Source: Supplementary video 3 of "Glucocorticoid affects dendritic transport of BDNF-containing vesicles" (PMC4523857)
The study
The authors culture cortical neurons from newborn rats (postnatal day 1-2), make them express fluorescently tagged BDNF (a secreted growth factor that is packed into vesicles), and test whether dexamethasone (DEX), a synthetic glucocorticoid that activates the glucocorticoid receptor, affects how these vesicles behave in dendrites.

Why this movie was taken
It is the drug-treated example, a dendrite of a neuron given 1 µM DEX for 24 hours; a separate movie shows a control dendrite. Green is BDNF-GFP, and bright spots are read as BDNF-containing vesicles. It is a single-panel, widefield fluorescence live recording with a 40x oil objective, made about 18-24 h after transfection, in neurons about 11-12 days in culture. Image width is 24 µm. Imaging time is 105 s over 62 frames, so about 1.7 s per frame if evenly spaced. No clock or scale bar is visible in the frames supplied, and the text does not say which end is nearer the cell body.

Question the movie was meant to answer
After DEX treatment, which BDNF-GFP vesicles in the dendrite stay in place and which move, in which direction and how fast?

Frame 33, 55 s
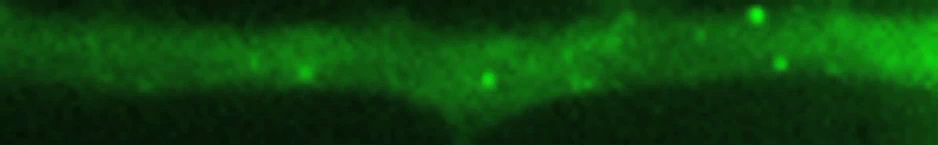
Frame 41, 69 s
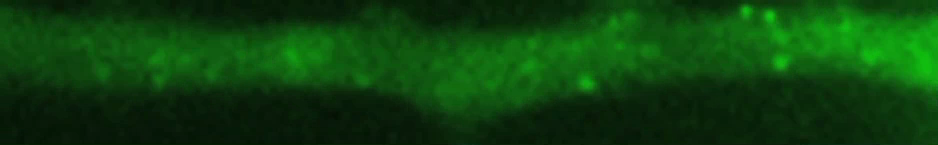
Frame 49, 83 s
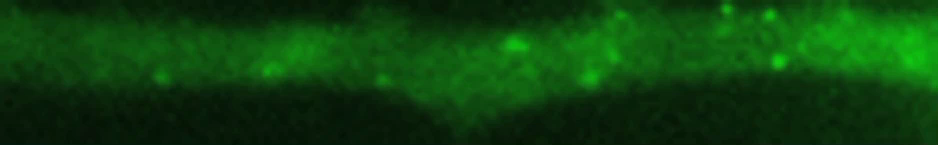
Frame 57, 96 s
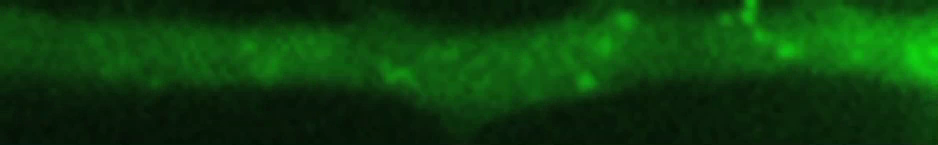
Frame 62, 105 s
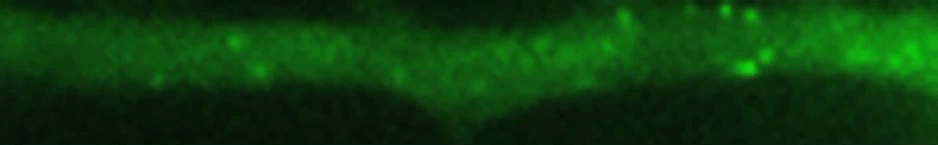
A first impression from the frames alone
Several long-held BDNF vesicles leave their resting places within about 15 s of each other. Seen: between about 83 and 98 s the vesicle settled just before the swelling hops about 0.4 µm toward the brighter end and stops again (a short smear there at 96 s). The margin vesicle beside the swelling, present since 12 s, is gone by 98 s. Both members of the marginal pair shift by 93 s. The long-anchored vesicle moves inward by about 0.3 µm. A vesicle toward the dimmer end also loses signal after 88 s. The shifts go in different directions, so stage drift does not explain them, and the swelling outline hardly moves. The notes considered only local loosening beside the passing carrier. Inference: a signal along the dendrite, such as a calcium rise or an actin or motor-adaptor change, may have released several tethers together. Established: activity can change capture and release of dense-core vesicles. With few vesicles, chance clustering is a serious alternative.

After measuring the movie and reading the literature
Resting BDNF vesicles shift, but not measurably together
A few resting BDNF vesicles in one drug-treated dendrite do shift near the end of the movie, but 5 of 13 moving then is no more than the 7 of 14 seen just before, so a shared release signal is not supported, though a partial one cannot be ruled out.

The question is whether resting BDNF vesicles spread over more than 10 µm of one DEX-treated dendrite let go together at 83-98 s. Two tests that matter cannot be run here: a calcium signal, and repetition in a second DEX movie. The timing test can be run but is weak for partial synchrony.

Seen: 3 of the 6 named vesicles make lasting moves. The one before the swelling creeps about 0.5 µm toward the brighter end over frames 55-59 and stops; the anchored vesicle moves inward about 0.3 µm from frame 52; the right pair member moves about 0.5 µm. The left pair member shifts and returns. Two claims fail. The margin vesicle does not vanish: a fainter spot stays after an abrupt dimming, at a site where a brighter vesicle had joined a fainter one, so probably one of two left or changed. The dim-end vesicle fades and recovers in place. The pair had been shifting long before.

The togetherness is not established. With common motion removed, 5 of 13 held tracks have an onset above 7 px in frames 49-58, against 7 of 14 in frames 40-49 and in 45-54. Against my reading, 4 of 13 move more than 10 px, the highest of the windows sampled (best-window p=0.08), 11 of 13 move more than 5 px (p=0.07), and the uncorrected test reached p=0.047 at one of three thresholds. Part of that late excess is a shared 0.1 µm leftward displacement at frames 53-54, which the swelling tip also shows. A planted 0.5 µm jump of all 11 tracks was found in 12 of 12 runs, but of 6 in only 6 of 12. Whole-shaft release of large moves is thus unlikely; partial release stays open. The control dendrite shows no clustering.

A local version, with pair and anchor loosening as a bright carrier passes, is possible but rests on one passage. The pair moved before it arrived, and 2 of 2 other vesicles it passed did not move promptly.

The best explanation (inference, about 75%) is independent hopping and flutter grouped by eye. Nearest known work describes dendritic BDNF puncta that stay, flutter, or suddenly move and return (PMC1180452). The source paper reports fewer stationary vesicles after DEX but no onset timing. Cause and mechanism are untested; in cortical dendrites activation increased static tPA vesicles, opposite to the proposed release (PMC9845363).

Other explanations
1) Local coupling in the right third only, about 15%. Seen: the pair and the anchored vesicle, about 1.2 µm apart, shift at frames 50-57 as one bright carrier passes (x about 695 at frame 52, at the pair by 53, x 822 at 55). Against: the pair moves at frames 50-51, before the carrier arrives, and the carrier passed 2 of 2 other resting vesicles (pre-swelling, margin) at frames 47-51 with no prompt displacement. One carrier, one passage; no statistical test of this local version was made.

2) A dendrite-wide signal (calcium, actin, motor adaptor) releasing tethers, about 7%. For: weak late excess at 5 and 10 px (p=0.07, 0.08), and partial synchrony is not excluded. Against: no excess at 7 px, staggered and partly gradual moves, 2 of 6 named vesicles stay put. Needs a calcium indicator and TTX, which this movie lacks. In dendrites of cultured cortical neurons activation increased static tPA vesicles, the opposite sign, and TTX had no effect (PMC9845363); different cargo.

3) Pure stage or focus artefact, about 3%. For: common shift of 0.1 µm at frames 53-54. Against: too small for 0.3-0.5 µm moves in differing directions.

The margin dimming may be departure of one of two overlapping vesicles, defocus or cargo release; not separable here.

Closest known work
Nearest: PMC1180452 (opened, passages), BDNF-GFP in cortical dendrites. 64% of puncta do not move or flutter back and forth; some suddenly move and return, others suddenly stop. Same: cargo, compartment, single-vesicle behaviour. Different: no DEX, no timing between vesicles. What is left as new is only the claimed coincidence, which is not supported here.

PMC4523857 (source; opened): fewer stationary vesicles after DEX; per-vesicle classes only.

PMC9845363 (opened, passages): activation increases static tPA vesicles in cortical dendrites; TTX or CNQX/APV has no effect. Different cargo, opposite sign to the proposed release.

PMC6823667 (opened, passages): crowding review; stationary cargo impedes moving cargo. No report in the passages read of a passing vesicle releasing several resting ones.

PMC4341531, PMC3554613 and PMC7447270: search abstracts only, not opened.

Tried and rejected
- Per-frame drift correction from median steps accumulated -11.6 px in x while whole-image registration gave about 0; not relied on.
- "Fraction of tracks with an event" statistic failed its positive control; not used as evidence. It too peaked late (best-window p=0.125 and 0.43 at 5 and 6 px).
- Onset statistic without common-motion correction: planted synchrony mostly missed with 4-6 of 8 tracks, about half found with 8 of 8 at 20 px. Positive control rerun after correction.
- Subtracting a median over 10-16 tracks adds noise, and could remove part of a real shared movement in one direction; uncorrected values are therefore also given.
- Best-window p varies with track set (0.10 or 0.67 at 7 px; 0.38 or 0.08 at 10 px), so no single value should be leaned on.
- Nearest-spot tracker jumped between pair members and between the anchor and a second carrier at frames 60-62; positions there were read from a check.
- Margin edge under the anchored vesicle receded about 4 px at frames 54-58 without consistent change in flanking columns; probably the vesicle moving inward, not shaft deformation.
- Exocytosis not testable; no suitable reporter.

